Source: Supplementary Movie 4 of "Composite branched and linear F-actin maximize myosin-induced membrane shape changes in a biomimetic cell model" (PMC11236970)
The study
The authors enclose purified actin, skeletal muscle myosin II and actin-nucleating proteins inside giant lipid vesicles (liposomes), with no cells. They build branched (Arp2/3), linear (mDia1) or mixed actin networks at the membrane, switch myosin on with light, and ask how network architecture affects force generation and membrane shape.

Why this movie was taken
It shows one liposome of the linear-network condition: membrane-anchored His-mDia1 (25 nM) with profilin (0.1 µM), no Arp2/3 and no His-VCA. Myosin was held inactive by blebbistatin while actin assembled in the dark for more than 10 min; a 405 nm laser, which inactivates blebbistatin, was then applied at each frame. Spinning-disk confocal, mid-plane. Left: membrane (TopFluor PC lipid). Middle: actin (rhodamine-actin). Right: overlay, membrane green, actin magenta. Frames 6 s apart, 0:00 to 2:00 (min:s). Scale bars 10 µm.

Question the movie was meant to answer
After light activation of myosin, what happens, if anything, to the distribution of actin and to the shape of the membrane?

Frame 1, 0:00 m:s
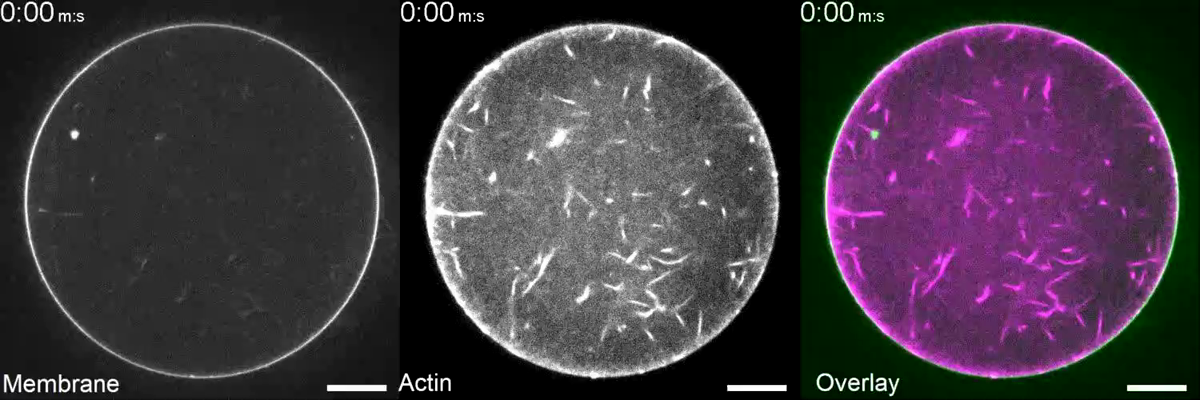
This is a cell-free actin cortex: a giant liposome, roughly 60 µm across, enclosing actin, profilin and skeletal muscle myosin II, with mDia1 held on the inner leaflet by its His-tag. From other work, formins like mDia1 nucleate unbranched filaments and stay on the growing barbed ends while profilin delivers monomers, so filaments should be tethered to the membrane mainly through the formin. Without Arp2/3 there are no branches to tie neighbours together. Blebbistatin holds myosin in a weakly binding, non-force-producing state; 405 nm light inactivates the drug, letting motors slide and pull filaments. The test is whether a linear network can pass that pull across itself and on to the membrane.

At the start actin has assembled but shows no sign of contraction. A nearly continuous actin rim lines the membrane, thicker in places, while short rods, probably bundles of several filaments, lie scattered through the lumen; one projects inward several micrometres from the rim. Haze between them probably combines monomer and unresolved filaments. Actin has not gathered into one cluster, and the membrane is smooth and circular, so no net force visibly deforms it. Myosin is unlabelled, so its activity must be inferred from actin movement.

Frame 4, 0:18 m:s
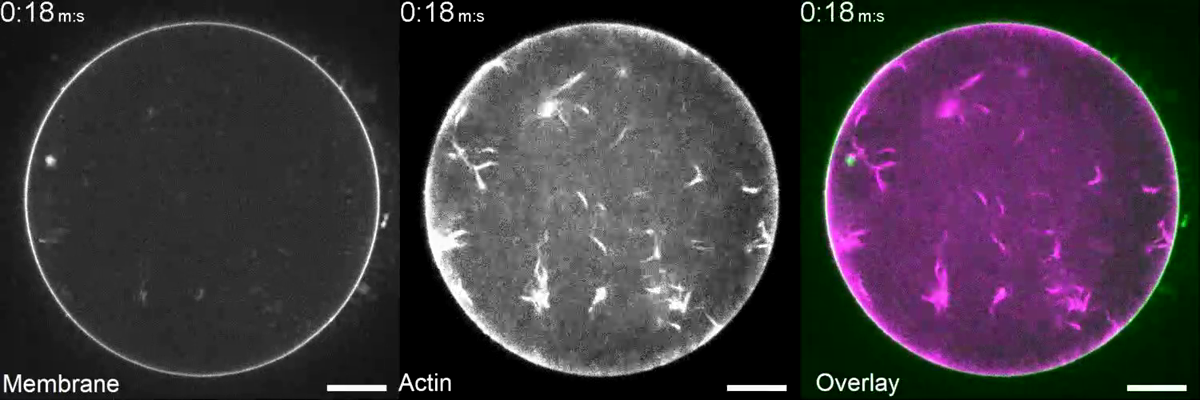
Myosin has probably begun pulling the linear network together, but only locally. Blebbistatin inactivation should let bipolar myosin filaments bind neighbouring bundles and slide them together, and the scattered rods now converge into fewer, thicker foci with splayed ends. Little changes in the first 6 s; most of the regrouping follows by 12 to 18 s. The rod projecting inward from the rim shortens into a compact tuft against the membrane, while the loose group in the lower lumen condenses into clumps and a slender pair of bundles becomes a frayed, foot-like cluster.

The frayed shapes resemble asters, which in other reconstituted systems form as myosin gathers filaments by their barbed ends; polarity is not visible here. Drift through the focal plane could explain single rods vanishing, but less easily several clusters growing together.

The actin rim persists and the membrane stays circular, so these local contractions have not visibly deformed it.

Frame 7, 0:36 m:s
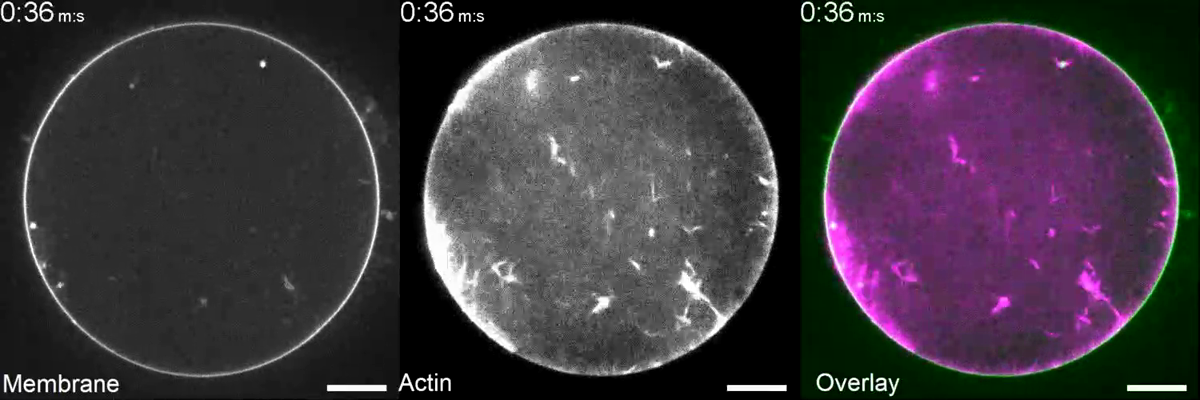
Actin is now accumulating unevenly at the membrane while clusters in the lumen keep compacting, so contraction is probably starting to act on the cortex as well as on loose bundles. The tuft on the lower-left rim becomes fringed by 0:24, then grows into a broad cortical patch along the membrane by 0:36. The upper-left rim thickens more slowly over the same time. Myosin could be sliding rim filaments together or drawing in nearby bundles. The foot-like cluster shrinks while shifting step by step toward the lower-left patch, ending as a small looped group beside it, which favours being pulled in. The branched group higher on that side disappears after 0:24, by capture by the rim or drift out of focus.

Across the lumen, the lower-right cluster tightens, and a straight strand rooted on the rim connects with it between 0:30 and 0:36. The strand is probably under tension, because the membrane now yields slightly: it flattens by about 0.15 µm where the strand is rooted and by a similar amount near the top of the liposome, while the flanks bulge by about 0.1 µm. This is barely visible on a 60 µm sphere but exceeds the 0.05 µm unevenness of the outline at 0:00. A linear network can therefore probably pull on the membrane where a bundle ties it to a contracting cluster, though only weakly.

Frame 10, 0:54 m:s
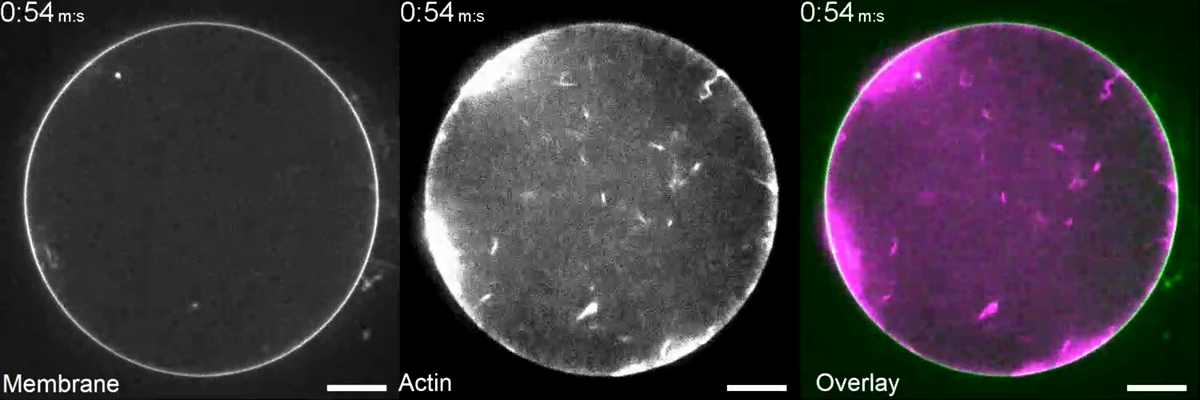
The strand-tethered cluster at the lower right probably makes its strongest pull on the membrane and then loses its grip. At 0:42 the membrane dips inward by about 0.3 to 0.4 µm where the strand is rooted, and the opposite, upper side flattens by about 0.1 µm. By 0:48 the cluster has gone from its place beside the rim and the outline is circular again to within 0.1 µm. Loss of the cluster together with the relaxation suggests a strand or its mDia1 anchors gave way under load. A splayed cluster deeper in the lumen, prominent only at 0:48, could be the released cluster recoiling, or another structure crossing this plane. A third patch builds along the lower-right rim as the cluster goes, so some of its actin may have stayed there.

Elsewhere, clusters from the lumen join the cortical patches. The looped group meets the lower-left patch by 0:42 and loses its outline by 0:48. The dense cluster in the upper lumen, followed since 0:18 through a lipid spot inside it, travels about 8 µm outward and is engulfed by the widening upper-left patch by 0:54. This steady approach is strong evidence for capture by the cortex rather than drift out of focus.

The lower-left patch draws up along the membrane, leaving the rim below it thinner, as expected if weakly linked filaments slide along the fluid bilayer. The membrane beside these dense patches stays round.

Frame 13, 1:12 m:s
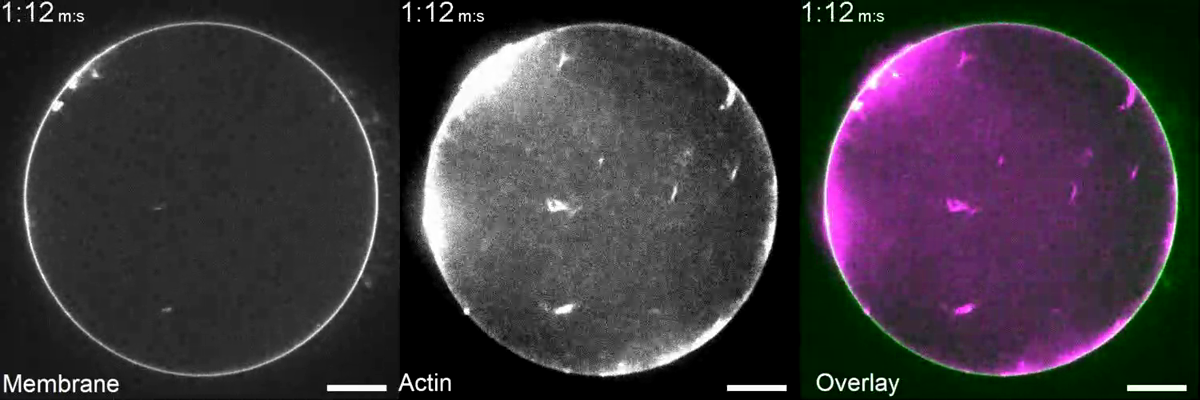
Myosin is probably now drawing cortical actin toward one side. The left patch moves about 6 µm up the membrane in 18 s, roughly 0.35 µm/s, while the upper-left patch widens and brightens, so actin begins to fill the gap between them and the rim below is left thin. The upper-left and lower-right patches hardly move along the membrane meanwhile, so a rotation of the whole cortex cannot account for this; actin is probably sliding over fluid lipid.

Bundles in the lumen become sparser: the two beside the left patch are gone by 1:12, by capture or drift, and the wavy strand at the upper right shortens into a hooked tuft on the rim. A cluster appearing left of the centre at 1:00, too suddenly for local assembly, then compacts into a loop.

The lipid spot carried in with the upper cluster moves on into the upper-left patch, and more lipid-rich spots appear around it against the membrane by 1:12. They are probably small vesicles or lipid aggregates swept in with actin, as the first one was, though small membrane folds are possible for the others. The liposome outline stays circular, so no large-scale deformation is visible.

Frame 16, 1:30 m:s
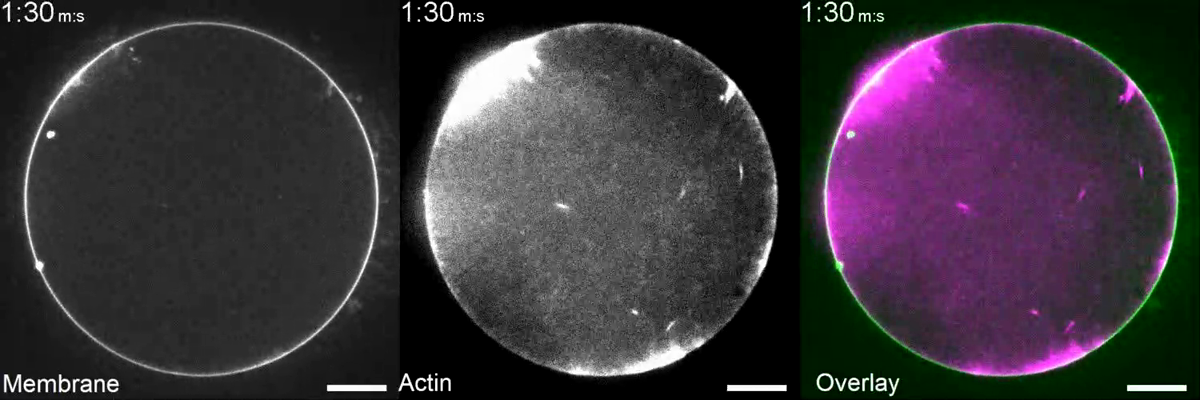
Myosin is probably now concentrating cortical actin into one dominant cap at the upper left, which thickens inward from the membrane, from about 3.5 to 5 µm, rather than just spreading along it. The splayed cluster near its upper edge, present as two pieces at 1:18, joins the cap as protruding arms by 1:24, and these shorten to stubs by 1:30. Followed step by step, this is another case of capture and compaction rather than drift out of focus.

Actin bridges the gap between the left patch and the cap most fully at 1:18 to 1:24; the gap then empties by 1:30 as the left patch thins and dims almost in place. Its actin may have fed the cap along the membrane or left this plane. The central loop compacts into a short rod. The patch that formed at the lower right persists and lengthens along the membrane toward the bottom, so gathering is still incomplete.

The lipid spots within the cap give way to diffuse signal. Actin bundles were already faintly visible in the membrane channel at the start, and this signal is no stronger, so it may be actin bleed-through. A bright round spot now sitting just inside the membrane below the cap cannot be explained that way and is probably a small vesicle. The membrane remains circular even under the cap.

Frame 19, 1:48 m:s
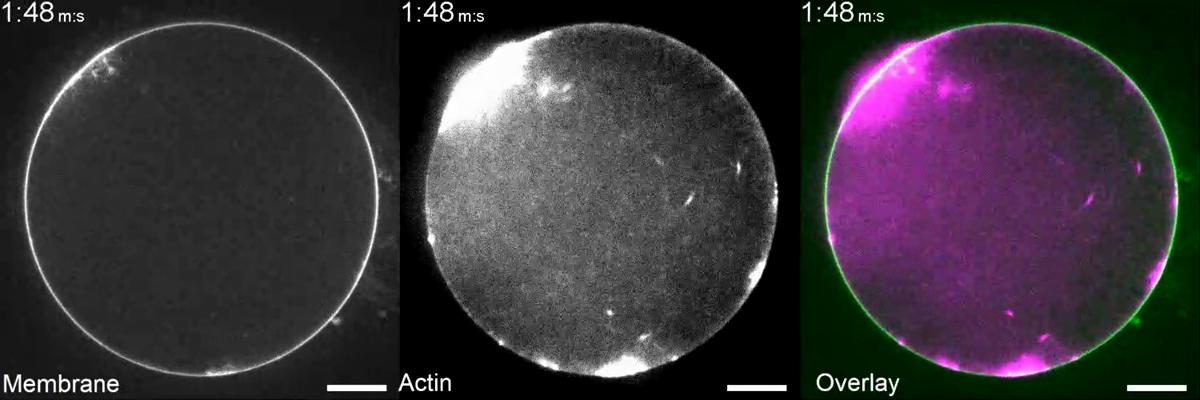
Myosin is probably now compacting the linear cortex into a few separate dense patches rather than one. The bottom patch is the one that formed at the lower right; it keeps sliding along the membrane, a further 5 µm or so since 1:30, and thickens into a mound by 1:48. A separate, smaller patch higher on the right-hand rim brightens, and the rim between the two thins. The upper-left cap stays dominant, hardly growing in area, and absorbs its remaining stubs by 1:36. The left patch fades to a thin rim, and the upper-right tuft shrinks to almost nothing, through sliding or loss from this plane. With no branches linking them, the patches probably pull mostly on their own surroundings.

A diffuse cluster appears beside the cap at 1:36 and brightens without joining it, while several short rods persist, so capture remains incomplete.

Grainy lipid signal returns inside the cap and also appears at the bottom mound, so lipid probably gathers where actin is densest. Trapped vesicles fit, but small membrane folds cannot be dismissed, and actin bleed-through may add the diffuse part. The overall outline remains circular.

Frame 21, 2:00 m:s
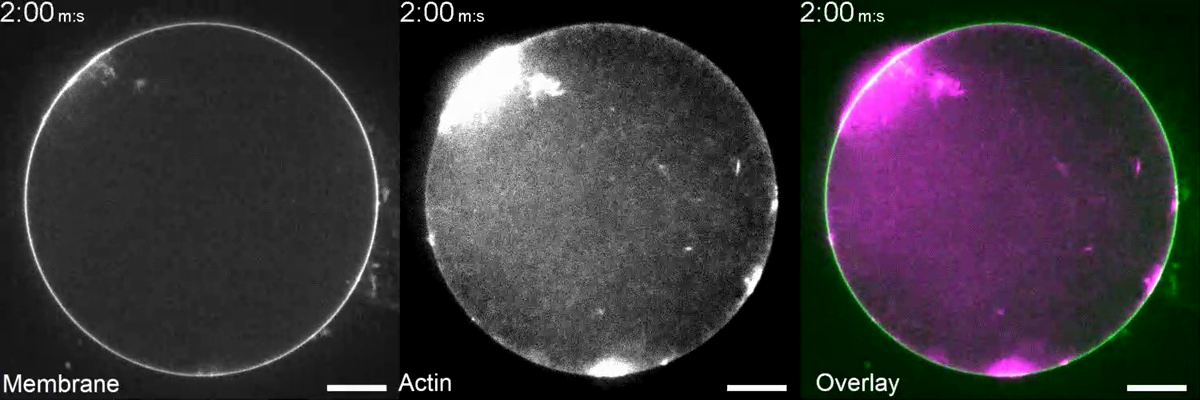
Actin is now settling into a few compact cortical patches, and rearrangement has slowed, probably because most of the material connected enough for myosin to pull has already been gathered. The cluster beside the upper-left cap, still separate at 1:48, brightens, touches the cap by 1:54 and is more firmly joined by 2:00, so capture continues there. The bottom mound becomes rounder while the small patch beside it dims. The small patch on the lower right-hand rim barely changes, and a few short rods remain in the lumen, though others fade or leave this plane.

A lipid spot now sits within the joining cluster, several micrometres from the membrane. This again favours small vesicles or lipid aggregates carried with actin, although folds within the cap are not excluded.

Over two minutes, a nearly continuous actin rim has become separate patches dominated by one cap. The liposome ends as circular as it began, its only measurable departure having been the brief, submicrometre pull by the tethered cluster up to 0:42. Contraction probably slides weakly linked linear filaments along the fluid bilayer, bending it only slightly and briefly where a strand holds; an unactivated control would be needed to attribute this firmly to myosin.

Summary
This giant liposome holds a minimal contractile cortex: membrane-anchored mDia1 should nucleate unbranched filaments, profilin supplies monomers, and light frees myosin II from blebbistatin so it can pull. At 0:00 actin forms a nearly continuous rim, with many short bundles in the lumen. By 0:18 the bundles regroup into fewer, frayed clusters, probably through myosin sliding filaments together. From 0:24 to 0:42 a cluster tethered to the lower-right rim by a straight strand pulls the membrane in by a few tenths of a micrometre; by 0:48 the cluster has left and the outline is round again. Meanwhile actin thickens into patches at the lower left, upper left and lower right, and luminal clusters join them, one followed outward for about 8 µm. By 1:12 the left patch has slid up the membrane, leaving thin rim below. By 1:30 the upper-left actin is a dense cap, which takes in splayed clusters, while the lower-right patch slides to the bottom. By 2:00 the cap dominates, with a rounded bottom mound, a separate small patch on the lower right-hand rim and few luminal bundles.

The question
After activation, actin goes from a nearly continuous rim with scattered bundles (0:00) to uneven patches (0:36, 1:12), then to a dominant cap with smaller separate patches (1:30, 2:00). The membrane shows no lasting or large-scale deformation, even beside the cap. It flattens slightly from 0:24, dips 0.3 to 0.4 µm at the strand at 0:42, and recovers by 0:48, on a liposome 60 µm across. The movie answers the descriptive question clearly for this liposome's mid-plane, but the mechanism only partly, because myosin is unlabelled and its role is inferred from timing and convergence. Companion movies of the same study help: a second linear liposome also gathers actin to one side while looking round, and a mixed-network liposome buckles clearly within 24 s. Deformation above or below this plane would be missed. Weak connection between filaments, anchors that slide or detach, and high membrane tension could each explain the round shape. In other liposomes, with α-actinin networks, contraction without membrane coupling usually leaves no detectable deformation (PMC12139798), so weak effective anchoring is a serious candidate.

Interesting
First, the membrane yields briefly where a strand ties it to a contracting cluster, then recovers within 6 s. The linear network may transmit force but lose its connections under load. I am confident of the deformation, which appears in both the membrane and overlay panels, and moderately so of its cause, since a passing flow could also stretch the liposome. Faster volumetric imaging and stronger anchoring would test this.

Second, contraction leaves several patches at 2:00. In open mDia1 networks, contraction forms small clusters that eventually merge (PMC11043346), so these may be islands that had not merged, or ones connected out of plane. The patches slide at roughly 0.2 to 0.4 µm/s while the cap stays put, which argues against simple rotation. Longer recording and added crosslinker would test the connection.

Third, lipid signal gathers where actin is dense: spots at the lower-left patch by 0:36, one carried in by a luminal cluster by 0:54, others at 1:12 and in the joining cluster at 2:00. Some bundles are faintly visible in the membrane channel at 0:00, so the diffuse signal in the cap may be actin bleed-through; the bright compact spots exceed it and are probably vesicles or aggregates, though small folds are possible. Single-label controls, a second membrane dye and electron microscopy would help.

Fourth, luminal clusters join the patches, meaning contraction may couple free and anchored actin. I am confident of the joining, less so of myosin's pull. Labelled myosin and mDia1, with unactivated controls, would show whether motors bridge them and whether anchors travel or detach.

